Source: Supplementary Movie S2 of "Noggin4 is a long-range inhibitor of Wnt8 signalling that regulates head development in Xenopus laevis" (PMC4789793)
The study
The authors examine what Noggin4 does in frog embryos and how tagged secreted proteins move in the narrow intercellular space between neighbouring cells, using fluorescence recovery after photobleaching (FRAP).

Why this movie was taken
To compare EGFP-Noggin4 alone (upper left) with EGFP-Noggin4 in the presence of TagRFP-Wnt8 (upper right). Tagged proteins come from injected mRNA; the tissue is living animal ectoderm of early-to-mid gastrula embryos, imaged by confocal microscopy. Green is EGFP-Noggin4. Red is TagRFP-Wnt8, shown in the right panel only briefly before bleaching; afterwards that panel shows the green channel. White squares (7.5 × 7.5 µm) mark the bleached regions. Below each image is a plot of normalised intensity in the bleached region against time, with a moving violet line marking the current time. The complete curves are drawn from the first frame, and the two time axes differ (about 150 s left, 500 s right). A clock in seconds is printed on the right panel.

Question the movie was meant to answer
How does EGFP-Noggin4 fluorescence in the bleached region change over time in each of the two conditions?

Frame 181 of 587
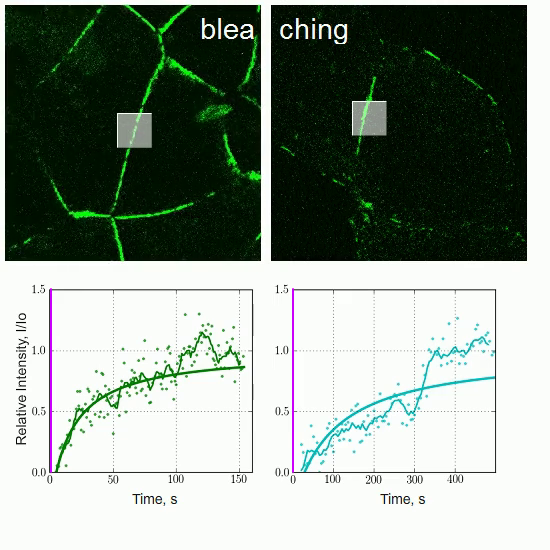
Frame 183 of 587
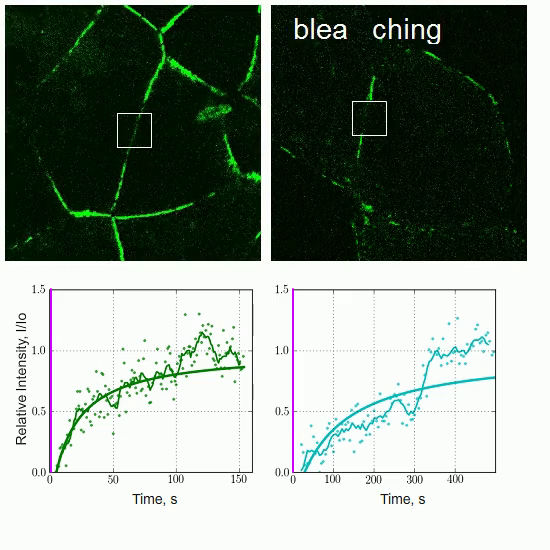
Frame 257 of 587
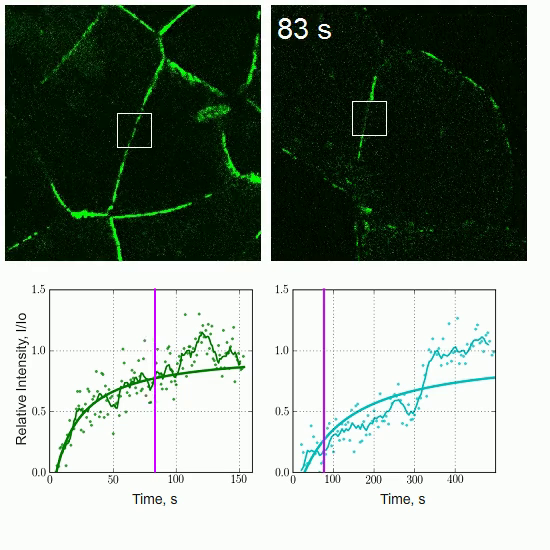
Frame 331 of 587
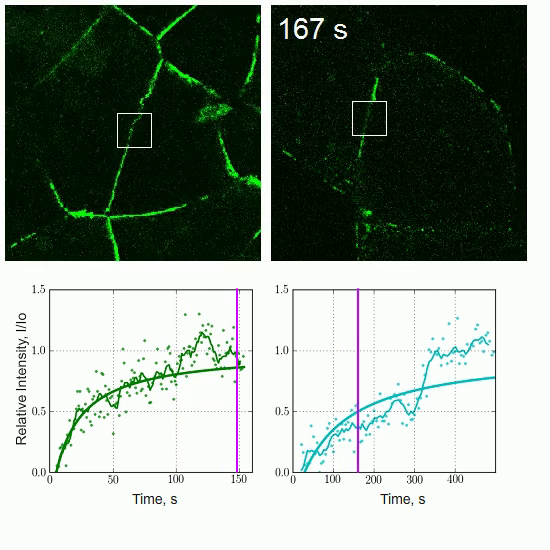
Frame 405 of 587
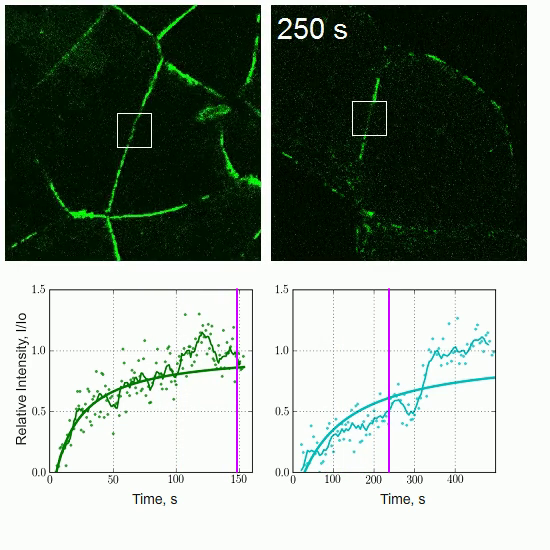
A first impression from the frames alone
EGFP-Noggin4 refills the gap several times more slowly in the embryo with TagRFP-Wnt8. Seen: by 83 s Noggin4 alone again crosses its square as a beaded line (plotted about 0.75), while only faint specks mark the Wnt8 embryo's stretch (about 0.2). Half recovery on the plots is about 25-30 s alone against about 165 s (fit) or 240 s (averaged data) with Wnt8. The dark stretch was longer without Wnt8, so bleach length works against this order. Inference: Wnt8 reversibly retains Noggin4, directly or through shared proteoglycans. Each condition is one border in one embryo, with unequal bleach depth, labelled reservoir and probably expression, so causation is not shown.

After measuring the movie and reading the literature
Wnt8 slows Noggin4 moving between frog cells
In this movie, fluorescent Noggin4 refills a bleached gap between frog cells within about a minute in one embryo where it is alone, but refills only slowly over several minutes in one embryo that also makes Wnt8, which is the result the source paper made the movie to show.

What the movie cannot test comes first. It shows one border with Wnt8 and one without, so it cannot show that Wnt8 is the cause, nor how it acts. Those tests are in the paper, not in these pixels.

What is seen: Noggin4 moves fast along the gap between frog ectoderm cells when alone and slowly in the embryo with Wnt8. Alone, the bleached stretch rose from 0.29 to 0.53 of its starting level by 76 s, with a half-time near 25 s. With Wnt8, after following tissue drift, it stood at 0.14 at 89 s and 0.18 at 269 s. The drawn fits cross half at about 28 and 165 s. The size of the effect depends on the measure: initial slopes differ only 2.6-fold, and the Wnt8 pixels gave no usable half-time.

The first reader saw a longer dark stretch without Wnt8. That is right. It spans about 56 pixels, although the drawn square is 34. The left panel is the same recording as in Movie S1 (correlation 0.9997; different fields give 0.08 and 0.09), where the bleach is called 15 um. A longer bleach refills more slowly, so this works against the effect. It also means that S1 is no independent repeat.

Several results sit badly with a simple curve. Pixels reach 0.56 and 0.28 where the plots reach about 1.0, and the Supplement says that data were renormalised. The Wnt8 fit misses its own data. A step at 300-340 s survives drift correction, drift is steady, and unbleached borders stay level. I earlier blamed drift for this step; that was wrong, and its cause is unknown.

The interpretation is the authors' own. The legend says the movie demonstrates retardation by Wnt8. They report about 30-fold lower effective diffusion, averaged curves, a control secreted protein not significantly slowed, a graft control with another TagRFP protein, and binding to Wnt8 but not to three other factors, near 90 nM. Wnt8 itself is slow, and later work finds most Wnt8 bound to cell surfaces.

What stays open: the control protein is already slow, so a general slowing of the gap is not fully excluded; and I saw neither removal of heparan sulphate nor a Wnt8 dose series.

Verdict: real, and the headline result of this movie in its source paper. Beyond it remain only a mislabelled square, a swapped legend in Figure S12 and one unexplained step in one border.

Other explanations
1) Bleach length: works against the effect; <2%. 2) A general Wnt8 effect on the gap that slows secreted proteins: EGFP-hep falls from about 0.68 to 0.42 um2/s, not significant per text, and Fig. S15b also shows the Wnt8 curve somewhat slower. Hep is already slow, so it is a weak control; about 12%. 3) Differences of reservoir, expression or imaging between two single embryos: cannot be excluded for the movie, but would not explain the replicated 30-fold; about 4% as main cause. 4) Unequal bleach depth: changes the offset, and can affect the apparent rate; about 2%. 5) Drift or focus: the right field drifts steadily by about 6 px; there is no jump at 300-340 s and the unbleached border and background stay level (54-59 and 14.0-14.5). Correcting drift lowers the late level from 0.36 to 0.28 but keeps the step. I therefore withdraw my earlier statement that the step coincides with drift; its cause is unknown. 6) TagRFP tag: argued against by the TagRFP-hep graft.

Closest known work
PMC4789793 (opened; the source): same experiment, result and interpretation; left as new: nothing biological, only the square-size mismatch and late step. Nearest other paper, PMC8139832 (opened at passages): most Wnt8 in Xenopus is bound to cell surfaces, little diffuses freely, which supports the anchor; about Wnt8 and Frzb, and the word search returned no Noggin4 passage. PMC5719454 (opened at passages): Wnt8 and Frzb sit on different heparan sulphate clusters and Frzb moves Wnt8 to its own; there the inhibitor redirects the Wnt. PMC4887204 (opened at passages): in-vivo affinities of Nodal for receptor and Lefty; different proteins. PMC9569377 (abstract only): binding-hindered diffusion of Nodal and Lefty.

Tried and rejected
Exponential fit to the Wnt8 pixels: hit its bound, not used. Movie S1 as independent repeat: same recording. First same-field test (0.63-0.70): rejected because shared text and square gave 0.56 for a different field; repeated with both masked. Drift as the cause of the late step: tested and not supported. Left frames after about 150 s: not used, time marker stopped. Scaling the plotted half-time ratio (about 6) by the square of bleach length gives about 16- to 24-fold; inference only, and the initial pixel slopes differ just 2.6-fold before such scaling.

